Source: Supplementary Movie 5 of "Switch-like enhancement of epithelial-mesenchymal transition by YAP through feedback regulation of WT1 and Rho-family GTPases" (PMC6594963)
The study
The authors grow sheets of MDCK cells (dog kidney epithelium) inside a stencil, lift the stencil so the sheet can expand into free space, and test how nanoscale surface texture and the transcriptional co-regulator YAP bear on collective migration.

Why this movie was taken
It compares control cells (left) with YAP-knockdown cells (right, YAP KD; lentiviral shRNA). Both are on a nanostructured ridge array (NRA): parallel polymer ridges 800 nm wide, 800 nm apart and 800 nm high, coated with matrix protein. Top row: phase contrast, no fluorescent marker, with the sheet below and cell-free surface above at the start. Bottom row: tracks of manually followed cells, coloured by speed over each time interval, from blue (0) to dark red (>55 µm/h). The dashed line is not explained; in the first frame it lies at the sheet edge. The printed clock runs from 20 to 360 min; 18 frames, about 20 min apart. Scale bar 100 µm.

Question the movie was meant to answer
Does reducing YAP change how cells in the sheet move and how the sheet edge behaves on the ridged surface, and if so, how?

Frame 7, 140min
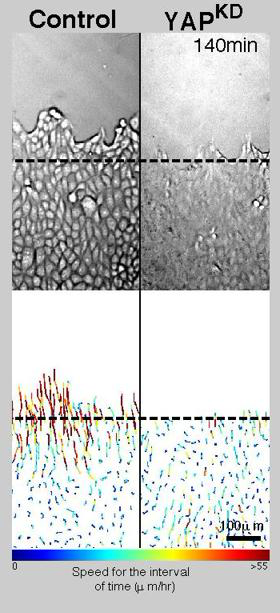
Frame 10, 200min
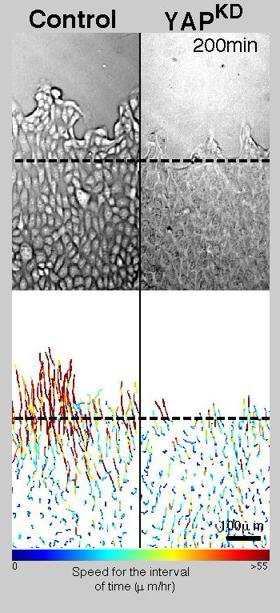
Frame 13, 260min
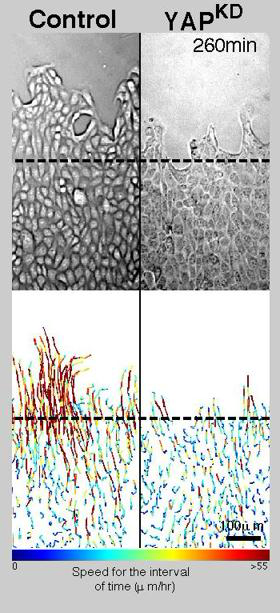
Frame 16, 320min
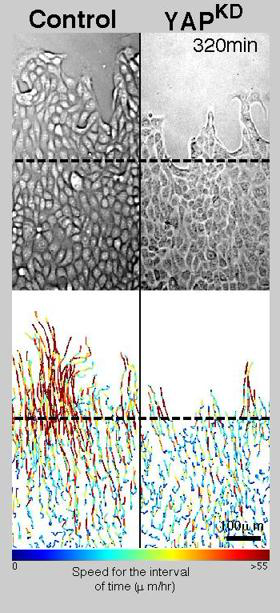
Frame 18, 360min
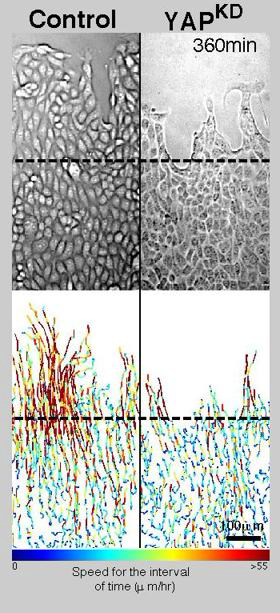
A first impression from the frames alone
A stalled pointed leader becomes a bridging partner, and its group later leads. Frames: a narrow spike rises in the bay by about 100-140 min, bends and blunts by 160-200 min without forming a finger, then meets cells turning off the main finger's flank around 240 min. At 320-360 min the group in this region advances about 40-60 µm while both older fingers gain little. Inference: leader competence may depend on lateral support or release from the concave margin, so contact with the finger frees or recruits a failed leader. Ordinary filling of a sheltered bay is the simpler alternative. Identity of the late group with the original spike cells is not proven.

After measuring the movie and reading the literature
Late leader comes from finger's side, not bay
In one bay between two fingers of an advancing kidney-cell sheet, a pointed cell stalls and stays behind, while the cell that later runs forward there comes from the side of the neighbouring finger.

In the control sheet a bay is left between two advancing fingers. The first reader saw a pointed leader stall there, meet cells from the main finger, and then head a group that moves ahead. The visible events are largely real (one bay, one movie), but the link between them fails.

A thin spike stands in the bay at 100-160 min and is blunted by 180 min. A cell on the main finger's right shoulder reaches over the bay and touches bay cells at 220-240 min, roofing a cell-free pocket that is nearly closed by 340-360 min. At 320-360 min the group beside the bay advances about 36 um by its tracked cell, or 45-75 um by its front, against about 27 and 15 um for the two fingers, read by eye.

The claim needs an identity test, and the only one available is the authors' manual tracks. It comes out against the claim. The late lead cell (1 of 1) runs up inside the main finger until 200 min, moves sideways until 260 min, then turns forward. The spike cell (1 of 1) has a slow track ending on the bay floor, about 180 um behind. The first reader named this result as refuting. The late leader was not awakened by contact either: about 50-85 um/h before and after. It does not pass the finger tips by the end.

In Movie 1, flank cells beside one unbridged bay also veer sideways and then run forward, so contact is not necessary in that case. The full sequence was seen in none of the five other movies; Movies 6, 8 and 11 appear to reuse Movie 1's control field.

Two measurements go against the simplest reading. The forward turn follows contact by 20-40 min, and one bay cell next to the spike also moved up around and after contact before slowing behind the group. Labelling, bridge cutting and Rac or myosin imaging would be needed, and cannot be done here; the cause of the turn is untested.

The paper uses this movie for speed and finger formation; its staining of other samples shows actin and phosphorylated myosin concentrated at bay margins, consistent with a held-back bay. Later leaders arising from existing outgrowths are already described in epithelial sheets (PMC6110746). What remains is one anecdote of an ordinary secondary leader on ridges.

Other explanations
1. Contact revives the stalled spike leader (first reader): about 4%. For: the order contact, then local advance; one neighbour of the spike advanced at frame 14. Against: the spike cell's track stays slow on the bay floor and the late lead cell comes from the main finger, already fast.
2. Contact redirects the flank cell from sideways to forward: about 8%, overlapping with the main account of origin. For: turn 20-40 min after contact. Against: a similar turn without contact in 1 of 1 unbridged bay; ridge guidance suffices. Not testable here.
3. Ordinary filling of a sheltered bay: likely for the pocket closing (frames 12-18), but does not supply the late lead cell, whose track does not start in the bay.
4. Tracking or montage artefact: about 5%. Repeated frames lie outside the event; phase and tracks agree when overlaid.

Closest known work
PMC6110746 (Vishwakarma 2018; opened, passages read), nearest: after about three hours additional leaders emerge from existing outgrowths and lead new followers (Phase 2), and new leaders are prevented within a leader's territory. Same: a late second leader from an existing finger, and a nearby protrusion that does not become a leader. Differs: no ridge array, no bridged pocket. What is left as new is one anecdote: the sideways reach over a bay and the later forward turn on ridges.
Not opened, abstracts only: PMC12527913 and PMC10482382, crawling at convex and cable-driven movement at concave edges, no leader fate; PMC4510701, gap closure by crawling plus actomyosin cable, fits the pocket closing; PMC3504005, topography directs cells in epithelial sheets.

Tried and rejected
Automatic edge segmentation by local texture followed halos, debris and the dashed line; front positions were read by eye from enlarged frames instead. The idea that the older fingers seem to gain little only because the panel crops them was rejected: the phase panel reaches y=33 and the tips stay inside it. Duplicate frames: only 1-2. The Movie 9 close-up failed, so that movie is used only descriptively. The enclosed pocket's area was not measured; intensity percentiles there were uninformative.

